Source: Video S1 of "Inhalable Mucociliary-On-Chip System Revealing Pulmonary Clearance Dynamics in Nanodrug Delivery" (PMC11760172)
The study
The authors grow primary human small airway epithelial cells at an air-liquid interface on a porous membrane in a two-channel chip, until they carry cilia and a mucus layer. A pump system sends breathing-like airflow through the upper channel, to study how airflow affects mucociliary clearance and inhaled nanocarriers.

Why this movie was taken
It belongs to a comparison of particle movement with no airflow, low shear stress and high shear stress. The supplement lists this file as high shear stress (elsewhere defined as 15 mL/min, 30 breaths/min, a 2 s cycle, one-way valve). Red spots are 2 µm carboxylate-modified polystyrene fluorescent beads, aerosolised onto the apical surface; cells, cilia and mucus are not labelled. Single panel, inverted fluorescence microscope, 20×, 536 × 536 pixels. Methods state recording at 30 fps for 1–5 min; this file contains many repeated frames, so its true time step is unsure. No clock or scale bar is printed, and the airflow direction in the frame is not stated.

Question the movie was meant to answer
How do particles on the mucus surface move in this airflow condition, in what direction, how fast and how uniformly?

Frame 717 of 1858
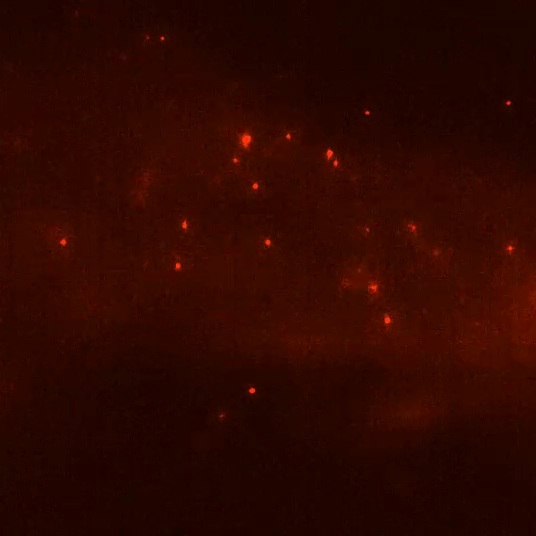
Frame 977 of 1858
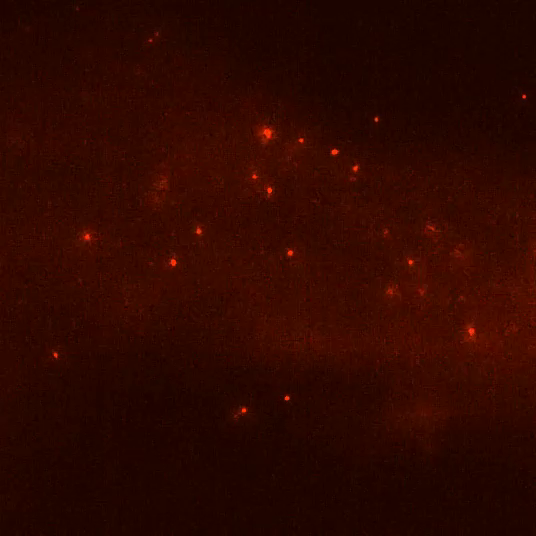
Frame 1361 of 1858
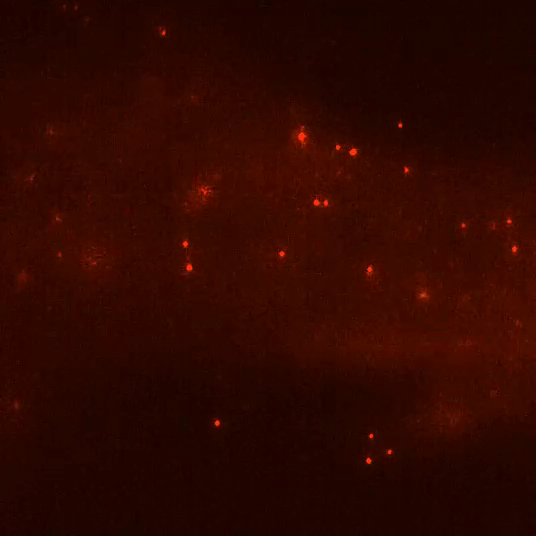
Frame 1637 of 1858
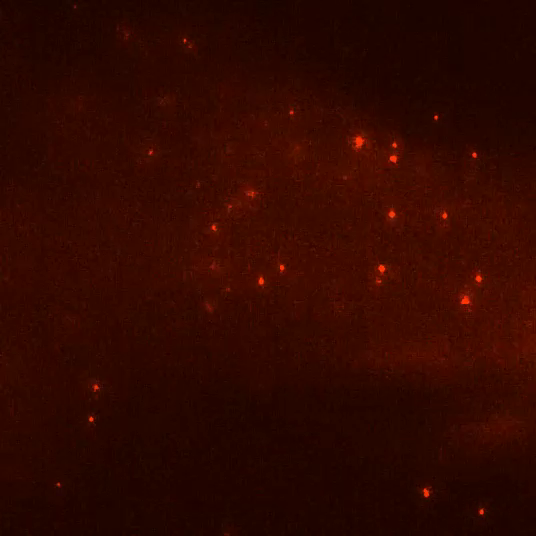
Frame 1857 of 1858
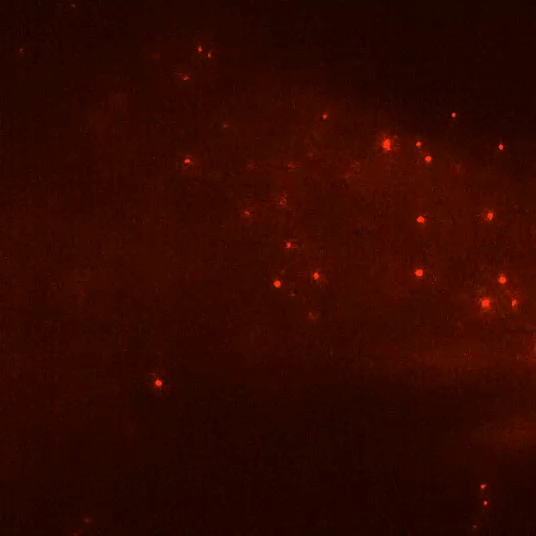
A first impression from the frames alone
Successive beads leave sideways at nearly the same steady rate, as if a cross-stream current had opened. Seen: at least three beads at different places and times move away from the central band. One does so about frames 1379-1591, one about 1538-1697 and one about 1644-1857. By eye each covers roughly 7% of the field per stroke cycle, with little net lengthwise gain, and the drift continues through pushes, returns and quiet phases. The first bead had been creeping lengthwise with much slower sideways drift until about frame 1361, then switched. The notes describe single sideways beads; the shared rate and the onset suggest one organised current. Inference: a steady drift that ignores stroke phase is what coordinated ciliary transport would look like if cilia here beat across the airflow axis. The current could also be thin liquid draining off the thicker central mucus, or mucus spreading sideways. If cilia drive it, the two drives separate in space: air dominates the central band and cilia the margin.

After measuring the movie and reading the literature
Beads drift both ways beside the mucus stream
Beside a stream of airway mucus rocked by breathing-like airflow, three beads slip sideways out of the stream late in the film, but others drifted back towards it, three of four of them dim and blurred, so this is not a new one-way current and may be a slow circulation whose depth and cause are untested.

The first reader saw three beads leave the central mucus stream sideways and suggested that a cross-stream current, perhaps driven by cilia, had opened. All three passages are real: 26 to 46 pixels per stroke cycle, 5 to 9% of the field, with almost no net lengthwise travel. Motion stays outward in push, recoil and quiet phases, but only two of the three are roughly steady; the third varies almost fourfold.

The opening is not supported. The beads cross the same line at frames 1357, 1501 and 1645, and the third lingers near it while the second leaves beside it. That suggests an edge in space, not an event in time. One bead moved outward from the first frame, others left at the upper left, and none of three lower-right beads shares the rate.

The opposite half was missed. Four beads move inward, three of them at 9 to 13 pixels per cycle during frames 205 to 981. Compared over the same strip, outward beads are sharp in five of five, while inward beads are dim and blurred in three of four; the fourth is sharp. Stream beads stayed in focus. One bead was followed out, round and back: it faded as it turned, came back blurred and sharpened near the stream.

The simplest reading is a slow overturning circulation, with return at another depth. I hold it at under even odds. Depth was not measured, the other two blurred beads were never seen to sharpen, two outward beads did not dim as they went out, and inward passages are mostly early and outward ones late. A flow in the plane that reversed in time is a serious rival. Opposite motion at the same time was seen only faintly or far apart.

The driver is untested. Motion between pushes is compatible with cilia, but no cilia are visible here, and the paper's beat map, from another field, shows only scattered beating patches. Secondary flow from air or surface forces is also possible.

Figure 4D plots the outward strand and lower-right loops of this field without comment and almost lacks the returning beads. The text describes back-and-forth movement aligning with airflow; the other figures show no bead tracks. Ciliary swirls in cultures and modelled vertical vortices are known. What is left as new is the contrast between sharp outward and blurred inward beads beside an airflow-rocked stream, in one film.

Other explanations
1. Flow in the plane that changes direction in time, with blur from a sloping or changing surface: fits early inward and late outward motion and the sharp inward bead; against it, sharpness differs at the same y. 0.32.
2. Drainage or spreading of thick central mucus: fits outward motion at lower and upper-left edges; against it, 4 inward beads. 0.13.
3. One-way cilia current opening at about frame 1361 (first reader): against it, staggered crossings, outward motion from frame 1, inward beads, 0 of 3 lower-right beads at the shared rate. 0.05.
4. Stage or focus drift, duplicated frames: stream-bead widths stable; a fixed top-left spot moves about 1 px in y and 6 px in x over the film. 0.03.
Possible drivers of the best reading other than cilia: steady flow set up by oscillating air, or surface tension and evaporation (text says near 100% humidity; Fig. 1C labels the incubator 95%). Neither excluded.

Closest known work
Nearest: PMC5799192 (passages opened), cilia-driven mucus swirls in human bronchial cultures. Same: cultures can carry beads on curved paths in any direction. Differs: no airflow, flow described in the plane, no depth difference in passages read.
PMC4975472 (passages opened): model of rotating culture mucus with a vertical-plane vortex that can reverse sense. Same: overturning. Differs: simulation, cylinder, no airflow.
PMC13178651 (passages opened): air pulses push bead-laden mucus, then recoil. Same: push and recoil. Differs: beads leaving focus are excluded; no cross-stream return in passages read.
PMC10339259 (passages opened): airway chip with airflow, transport along the channel. Differs: no edge circulation in passages read.
PMC12779159 (passages opened): simulated ciliary swirls with transverse and vertical transport. Differs: model, no airflow.
Left as new: sharp-outward and blurred-inward beads beside an airflow-rocked stream, in one film.

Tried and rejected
Shared opening time (crossings spread over about 290 frames). Uniform lower-margin current. Focus drift. Simultaneous opposite motion in one column: at the end only a faint bead within a single recoil, frames 1801-1833; not relied on. My earlier statement that the lower-right inward bead fades from 97 to 45 came from averaged frames; single-frame fits do not show a steady fade, so it is withdrawn. Some blurred-bead fits reach the 9 px limit or rest on peaks of 4-12, so their widths are rough. Speeds in micrometres per second not given: frame time unsure. Global registration used only to find pushes; it has tracking jumps.

